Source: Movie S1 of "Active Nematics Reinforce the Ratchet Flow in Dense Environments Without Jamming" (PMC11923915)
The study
The authors culture mouse neural progenitor cells (NPCs), which are elongated, as a dense layer on a flat PDMS substrate bearing moulded walls, and study how asymmetric confinement affects the collective movement of the cells.

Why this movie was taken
It is the bright-field time-lapse of NPCs in large ratchet channels. There is no fluorescent marker in this view; grey levels show cells and walls. The pale straight lines are the PDMS walls (about 20 µm high, roughly twice the height of a cell, intended to stop cells crossing). Two long outlined areas are stacked one above the other, each with rows of repeated asymmetric segments and an open rectangular reservoir at each end. A segment has a 50 µm gate on one side and a 470 µm opening on the other. The paper uses channels of opposite orientation; which orientation each area here has is not labelled. Images were taken every 6 min; the printed clock runs from 0.0 to 29.9 hours. A scale bar is at lower right (its label is hard to read, probably 200 or 250 µm). The black bands above and below are padding.

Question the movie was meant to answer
How do the cells move and how are they distributed over time in the channels and in the reservoirs at their two ends?

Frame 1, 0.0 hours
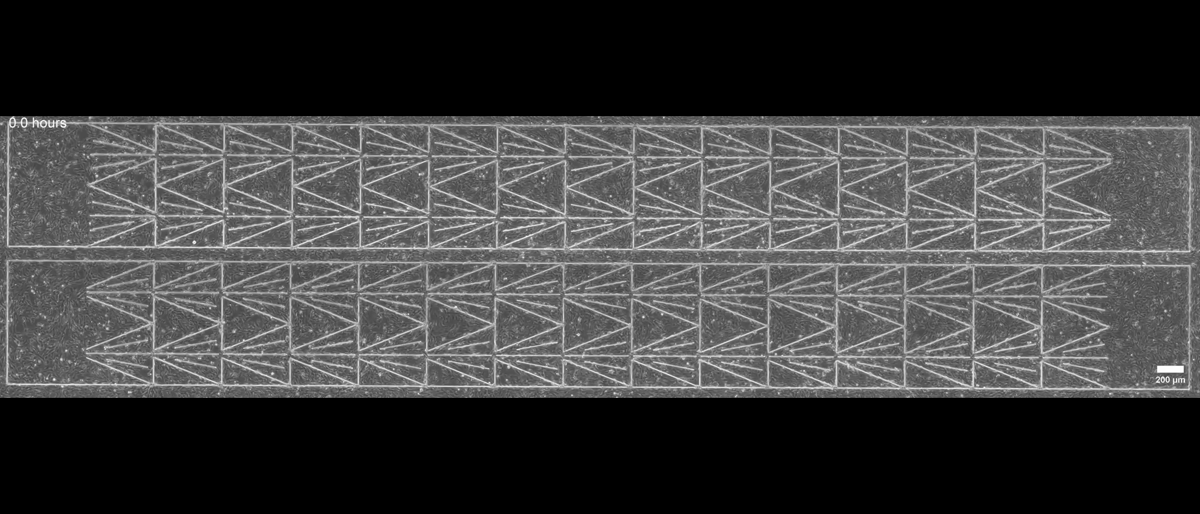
Neural progenitor cells behave here as a dense sheet of motile rods. In other cultures, these elongated cells align with their neighbours and glide back and forth along their long axes, so an unconfined layer has local order but no overall direction of transport. Their layers are also known to be extensile: aligned cells push outward along their axis, so a comet-shaped fault in the alignment drives flow from its tail toward its core (PMC10019763). Walls about twice a cell's height should steer cells along their length, and the repeated funnels break left-right symmetry. The experiment asks whether that geometry alone can bias back-and-forth motion into net flow, moving cells from one reservoir to the other.

The two areas are mirror images: the upper funnels narrow toward the right reservoir, while the lower ones open toward it. This is a useful internal control, because wall-driven transport should reverse between them, whereas drift across the dish should not.

At time zero, cells already cover the funnels, reservoirs and strip between the areas. Three reservoirs are about equally bright, but the upper right one is already somewhat brighter and the lower right one has the smoothest texture, so the right-hand ends do not start equal. Seeding, or transport before recording began, could explain this. In the close-up reservoirs, fine streaks curve and change direction over short distances, consistent with small aligned patches. Scattered bright, rounded cells may be dividing, dying or loosely attached. One frame cannot show movement, so any directional bias remains to be seen.

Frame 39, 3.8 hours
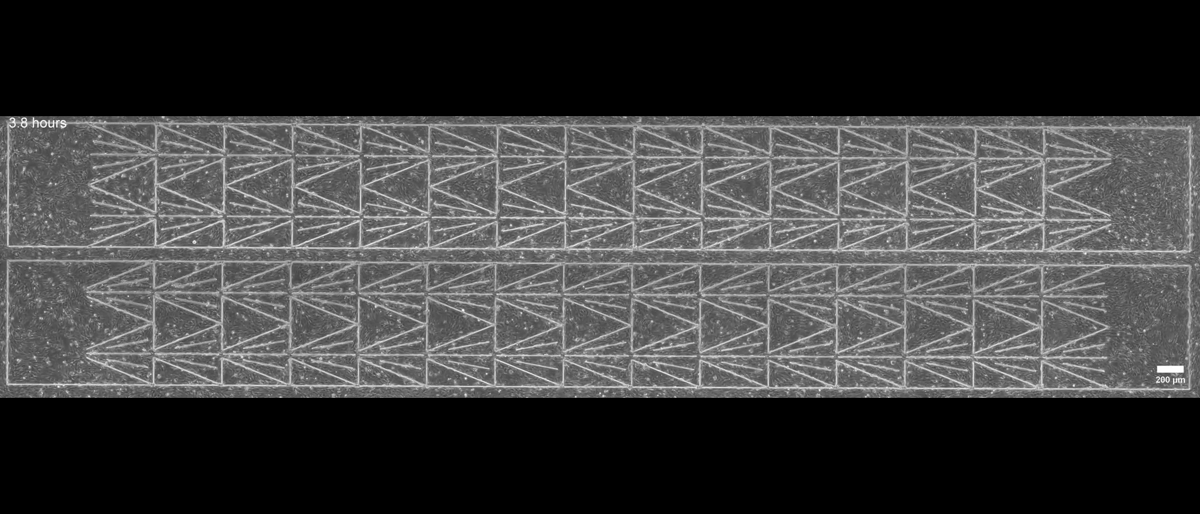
Neural progenitor cells already drift toward the narrow gates in both areas, although each cell also moves back and forth. Across the funnels, the layer's fine texture shifts toward the gates at about 8 µm/h, rightward in the upper area and leftward in the lower one, and faster in the gates themselves. A single drift across the dish could not give opposite directions in the two areas. In the closed triangular pockets between the upper funnels, cells show only a weaker drift, toward the pocket's tip. Cells entering the wide side probably align with the converging walls and fins, and an extensile layer forced to converge would push toward the narrow end.

The reservoirs have changed less. In the upper right one, cells beside the narrow exits form streaks that fan outward by about 2–3 hours, and by 3.8 hours the area is more coarsely textured, with more bright rounded cells. The lower right reservoir, at the wide mouths, gains less texture but was the smoothest from the start. The left reservoirs do not yet show the reverse; the upper one is even slightly brighter. All four brighten together, so division or thickening of the layer adds to any import.

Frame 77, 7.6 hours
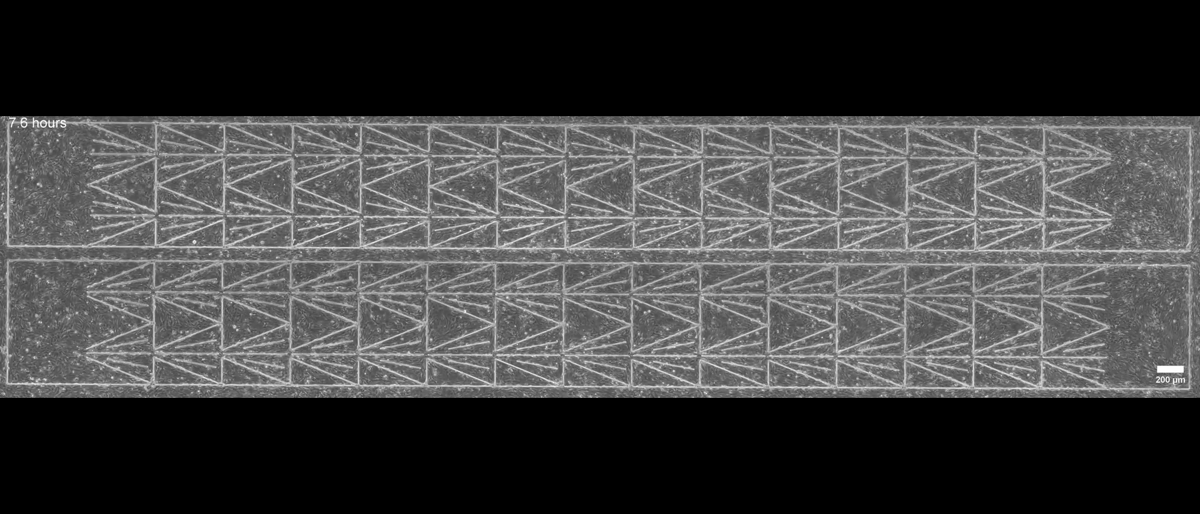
Neural progenitor cells keep drifting from wide opening to gate at about 7 µm/h in both areas, and the imbalance between the right reservoirs has grown. Beyond the upper area's narrow exits, the right reservoir becomes brighter and more mottled, with the clearest step between about 5 and 7 hours, suggesting that cells are crowding and partly piling up. Directly below, the reservoir feeding the lower area's wide mouths brightens more slowly and stays smooth. On the left, the two reservoirs are about equally bright, so the mirror symmetry appears in the direction of motion but not yet in the distribution of cells at that end.

Inside the funnels, streaks keep rearranging without obvious filling or emptying beyond the general brightening. This fits a relay in which each gate passes on about as many cells as reach its segment, leaving density to change mainly at the ends. The triangular pockets between funnels look closed; their cells form shifting, curved streaks, so they remain motile but cannot add to transport along the row. One bright, round body in such a pocket stays put throughout while its neighbours move. It is about 30 µm across, larger than a rounded cell would usually be, so it is probably debris, a dead clump or a flaw in the substrate.

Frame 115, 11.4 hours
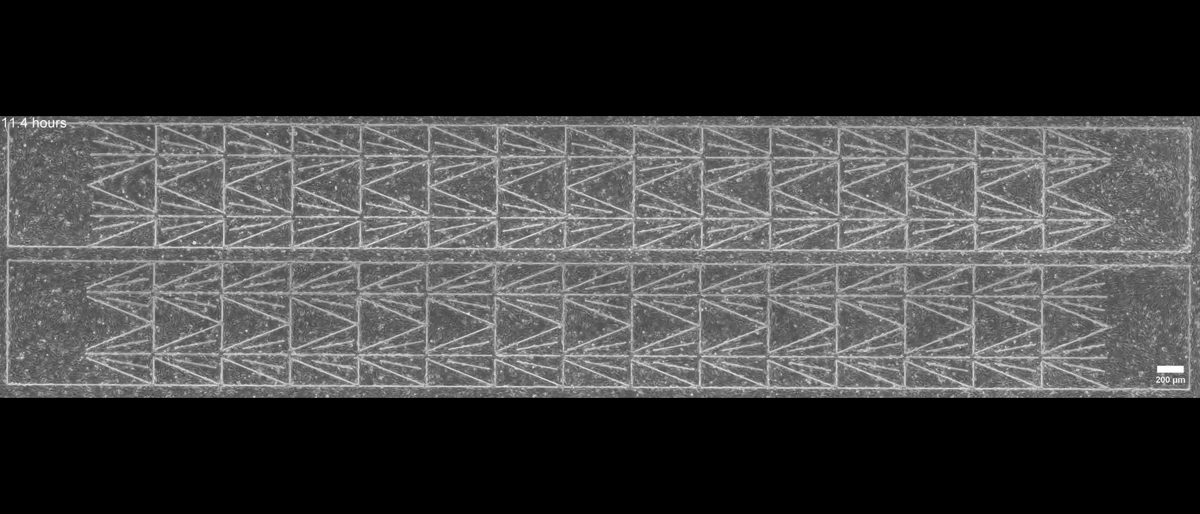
Neural progenitor cells keep streaming toward the gates, at about 9 µm/h in the upper area and 7–8 in the lower, and a gradient appears within the reservoir that feeds the lower area. The smooth, dark zone beside its wide mouths becomes more distinct from about 9.5 hours, while brighter streaks persist toward the far wall. The zone is not losing brightness outright: it gains more slowly than the layer behind it. In bright field, this suggests flatter, less crowded cells near the openings rather than bare substrate; fine cell outlines still cross the zone. Departure into the funnels probably offsets much of the local growth there, while the cells left behind spread into the space.

The upper area's right reservoir stays coarse and bright, and by 10.8–11.4 hours elongated cells radiate from its narrow exit, consistent with outflow that fans apart after the gate. The strip between the areas also grows brighter and more granular, perhaps through division or local crowding, so brightness alone cannot prove import. The left reservoirs remain about equally bright, and the funnels show no obvious emptying, which keeps the relay idea plausible.

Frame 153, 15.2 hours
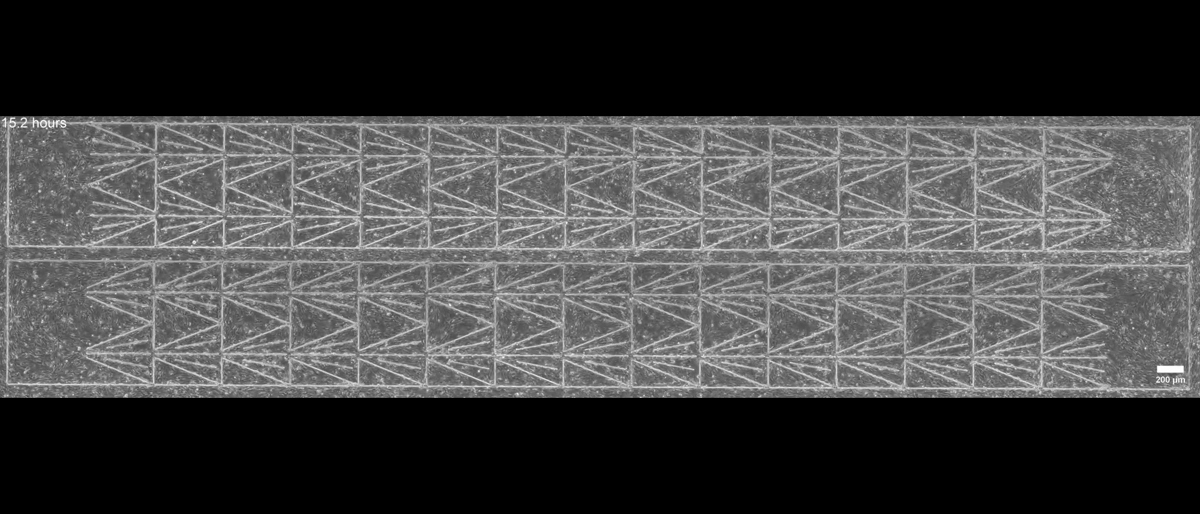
Neural progenitor cells keep moving from wide opening to gate at an unchanged 7–8 µm/h, yet the imbalance between the right reservoirs is now being maintained more than enlarged. Continued arrival without a growing difference implies that return movement, or division in the emptier reservoir, offsets the import. Outside the upper area's narrow exit, elongated cells form slanting streams at about 12.7–13.3 hours that later break into shorter, differently oriented patches. Bright, crowded cells shift position and are often most prominent toward the far wall and its corners, while darker, flatter patches open in the middle. Arriving cells therefore probably spread and circulate rather than pile up steadily at the gate, and the walls may hold them where they collect.

In the lower area's right reservoir, the dark zone at the wide mouths persists without becoming clearly empty. Cells behind it form curved streaks, so the remaining layer is motile and probably resupplies the mouths, partly offsetting the loss. At the left, the lower reservoir becomes slightly brighter than the upper one for the first time, modestly strengthening the mirror-image pattern, although the upper one has no distinct dark zone beside its mouths. Brightness still cannot measure cell number.

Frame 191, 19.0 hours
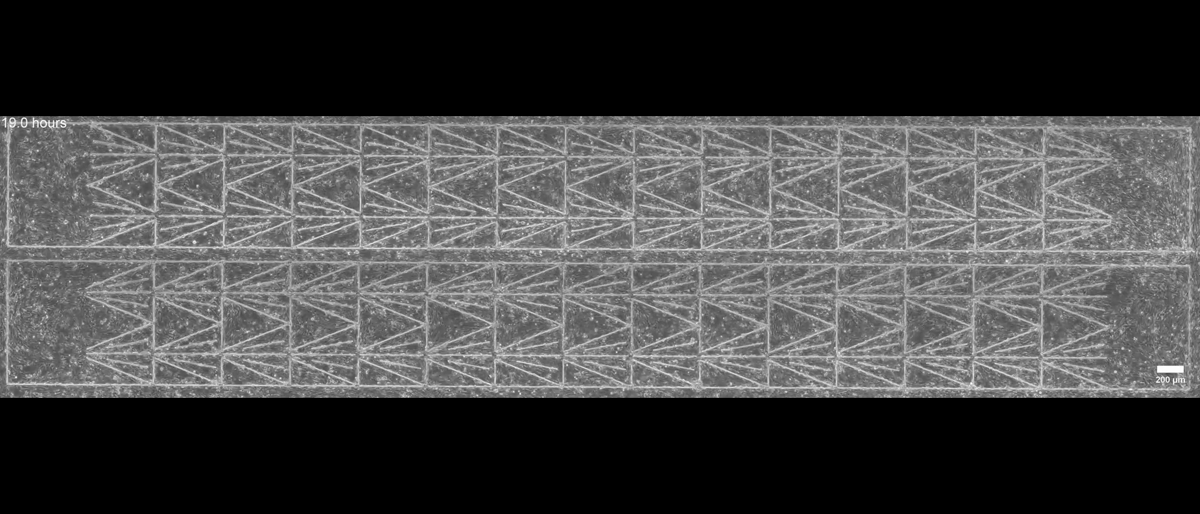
Neural progenitor cells drift toward the gates most strongly in the lower area now, at about 10 µm/h in its funnels compared with 7 in the upper ones. In its right reservoir, the dark zone beside the wide mouths is more distinct by 19.0 hours, consistent with brisk departure there. Above it, the reservoir beyond the upper gates brightens in a further step between about 15 and 17 hours, and crowded cells build up strongly in its lower far corner. On the left, the lower reservoir stays slightly brighter than the upper one, in the mirror-image sense. The upper left reservoir has only scattered dark patches, however, and no lasting zone beside its mouths like that in the lower right.

In the upper area's right reservoir, cells beyond the upper gate align into a slanting band toward the far wall by about 17.7–18.4 hours, and part of it persists at 19.0. The layer between the two gates remains darker. Outflow probably travels as streams of aligned neighbours that leave this sheltered region less crowded, although back-and-forth movement within the band cannot be excluded. The funnels still show no overall emptying, consistent with the relay.

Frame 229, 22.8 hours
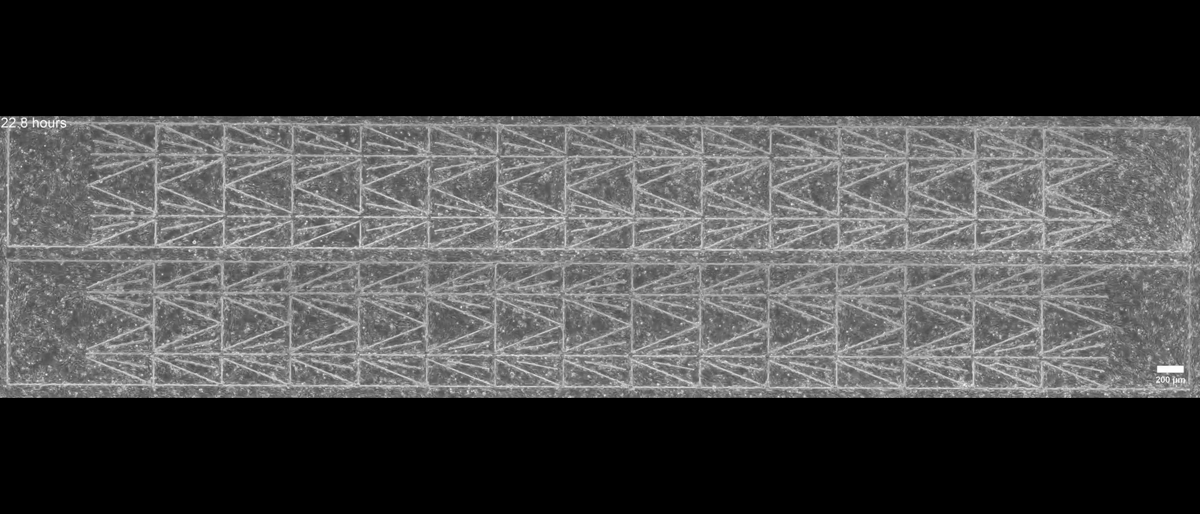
Neural progenitor cells still drift toward the gates, at 8–9 µm/h in both areas, while the imbalance persists and the layer keeps reorganising. In the upper area's right reservoir, the slanting band of aligned cells breaks up by about 20.3 hours, leaving shorter patches with changing orientations. That band was therefore a passing alignment pattern rather than a fixed outflow route. Bright, crowded cells remain along the far wall and most of all in its lower corner, probably because cells steered along the walls converge there and have no onward path.

In the lower area's right reservoir, the dark zone at the wide mouths becomes patchier around 20.3–21.5 hours as brighter cells appear within it, then is broadly dark again by 22.8. The reservoir as a whole brightens about as fast as the one above it, so resupply and division there now keep pace with departure. The upper left reservoir brightens most slowly, so the mirror-image contrast at the left grows to about twice its value at 19 hours. The funnels neither empty nor fill beyond the general brightening, consistent with a relay near steady state.

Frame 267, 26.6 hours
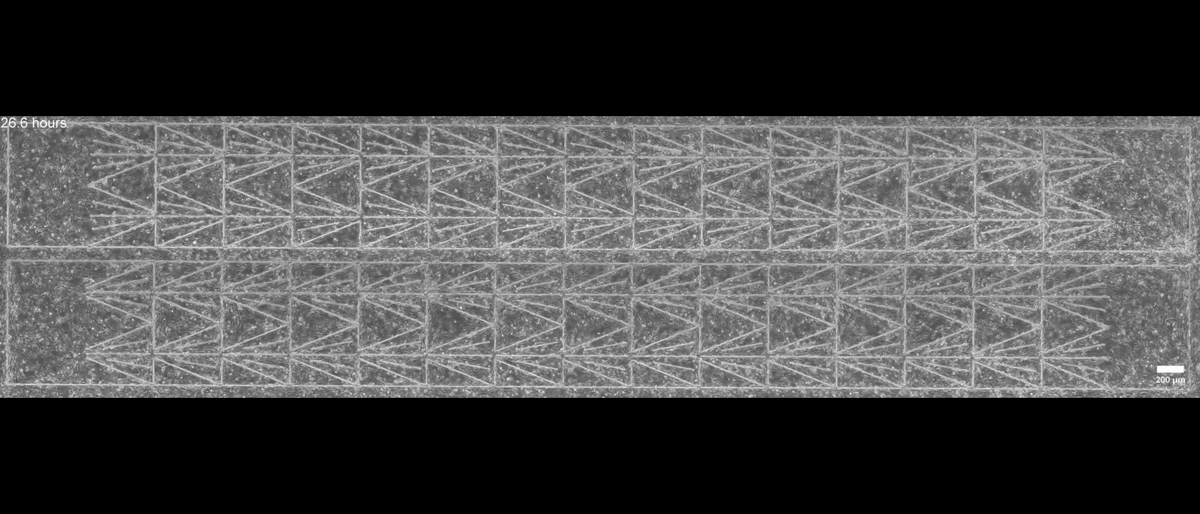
Neural progenitor cells keep drifting toward the gates at 7–8 µm/h, and they reorganise outside the lower area's narrow exits without a clear further build-up. In its left reservoir, cells near the upper gate form streaks that splay from the tip, arch back toward the top wall by about 24.7 hours, then lose that pattern; a splayed arrangement is visible again by 26.6 hours. Outflow that spreads after the gate would look like this, and the net drift through the lower funnels supports it, although cells also glide back along the same lines. Bright, rounded cells become scattered rather than collecting at the tips, so arrivals probably disperse into the layer.

In the lower area's right reservoir, the dark zone at the wide mouths persists, still suggesting departure there. At the left, however, the upper reservoir becomes more speckled, while the lower one looks little more crowded. The mirror-image contrast at that end is therefore weaker now, perhaps through resupply or division in the upper reservoir. The funnels still neither empty nor fill beyond the general brightening.

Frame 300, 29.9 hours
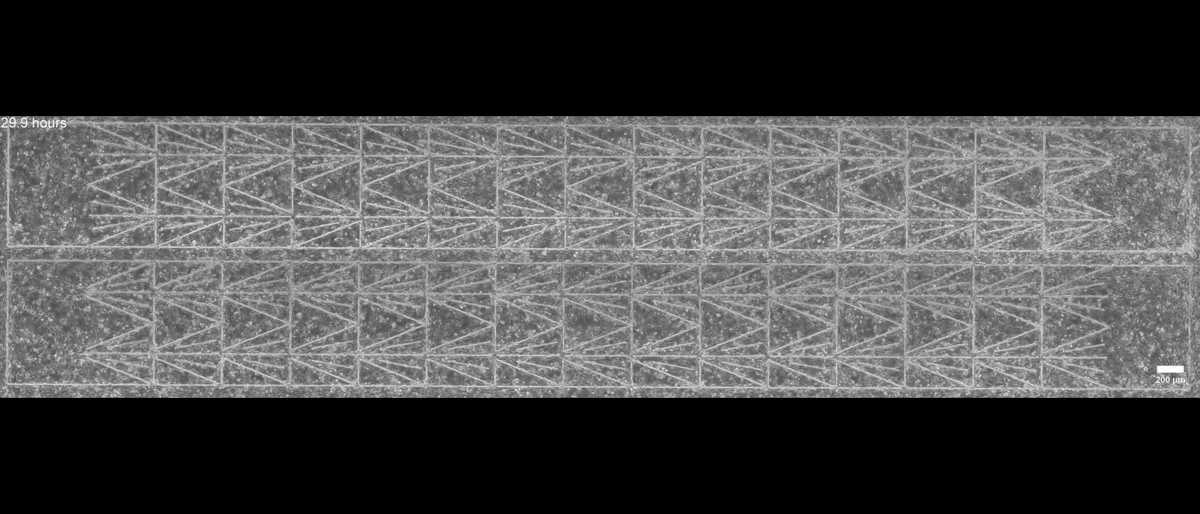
Neural progenitor cells end the recording still drifting toward the gates, at about 7 µm/h in the upper funnels but only about 5 in the lower ones, their slowest interval. In the lower area's right reservoir, the dark zone at the wide mouths shrinks to a narrow strip beside them as brighter, speckled cells fill the rest. Weaker departure, with continued resupply from behind, would explain both changes. The upper right reservoir stays bright and mottled, especially along its far wall, but its lead over the one below narrows slightly. At the left, the lower reservoir is now brighter than the upper one by more than at any earlier time, and the upper layer is dark beside its wide mouths, so the weakening at 26.6 hours was temporary.

Inside one closed pocket of the lower area, curved streaks at 26.6 hours become steeper by 27.2, then give way to less ordered texture. Cells in such pockets also show a weak net drift toward the tip, where there is no exit, so they probably circulate or climb over one another. Convergence alone can therefore bias motion, but transport needs the gate. The pockets are now darker relative to the connected funnels than at the start, although no funnel visibly fills or empties.

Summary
Neural progenitor cells form a dense layer whose back-and-forth crawling is rectified by the funnels. Throughout the 30 hours, the layer's texture drifts from wide opening to narrow gate at about 8 µm/h in the funnels and about 13 µm/h at the gates, rightward in the upper area and leftward in the lower one. The drift is nearly steady, strongest in the lower area at 15–19 h and weakest there after 26.6 h. It probably arises because converging walls force an extensile layer to splay, and cells fan out after the gate. The reservoirs change less clearly. All of them brighten, as do the unconfined margins, probably through division and thickening. The upper right reservoir, beyond the gates, already starts brighter than the lower right one at the wide mouths; this difference grows until about 7 h, steps up at 15–17 h, then holds and narrows slightly at the end. A dark zone beside the lower area's wide mouths develops from about 9.5 h and shrinks by 29.9 h. The left reservoirs are about equal until about 13 h, then differ in the opposite sense, most at 29.9 h. No funnel visibly empties, so segments probably act as a relay.

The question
Cells move in both directions but with a net bias from wide opening to gate, in opposite directions in the two areas, so drift across the dish cannot explain it. A companion movie with labelled nuclei shows the same direction, at 17–44 µm/h in three gates. Cell distribution answers less firmly: in each left or right pair, the reservoir beyond the gates gains slightly more brightness than the one at the wide mouths, but more than half of the right-hand contrast is present at time zero. Crossings and cell numbers are not counted here. The drift is weighted toward high-contrast cells, and closed pockets show an apparent 2–4 µm/h, so the speeds are approximate.

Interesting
1. The reservoir imbalance nearly levels off although drift toward the gates continues. Crowding may drive return movement through the gates, or division may refill the emptier reservoir. Confident of the steady drift, moderately sure of the plateau, unsure of the cause. Test: count labelled nuclei and gate crossings in both directions at different densities, with division blocked.

2. Bright cells collect along the far wall and especially in the lower corner of the upper right reservoir, not steadily at its gates. Walls may guide aligned cells into dead ends, where they pile up. Fairly sure of the pattern. Test: round the corners or lengthen the reservoir, with confocal height and viability imaging.

3. In closed pockets, cells drift weakly toward the tip although nothing can leave, and the pockets fall further behind the funnels in brightness (the gap roughly doubles). Converging walls may bias motion by themselves, with return movement in a flatter, fainter layer, while connected funnels store some imported cells. Moderately sure of the brightness gap, less sure of the drift. Test: track nuclei in three dimensions in closed pockets, and in the same pockets opened at the tip.

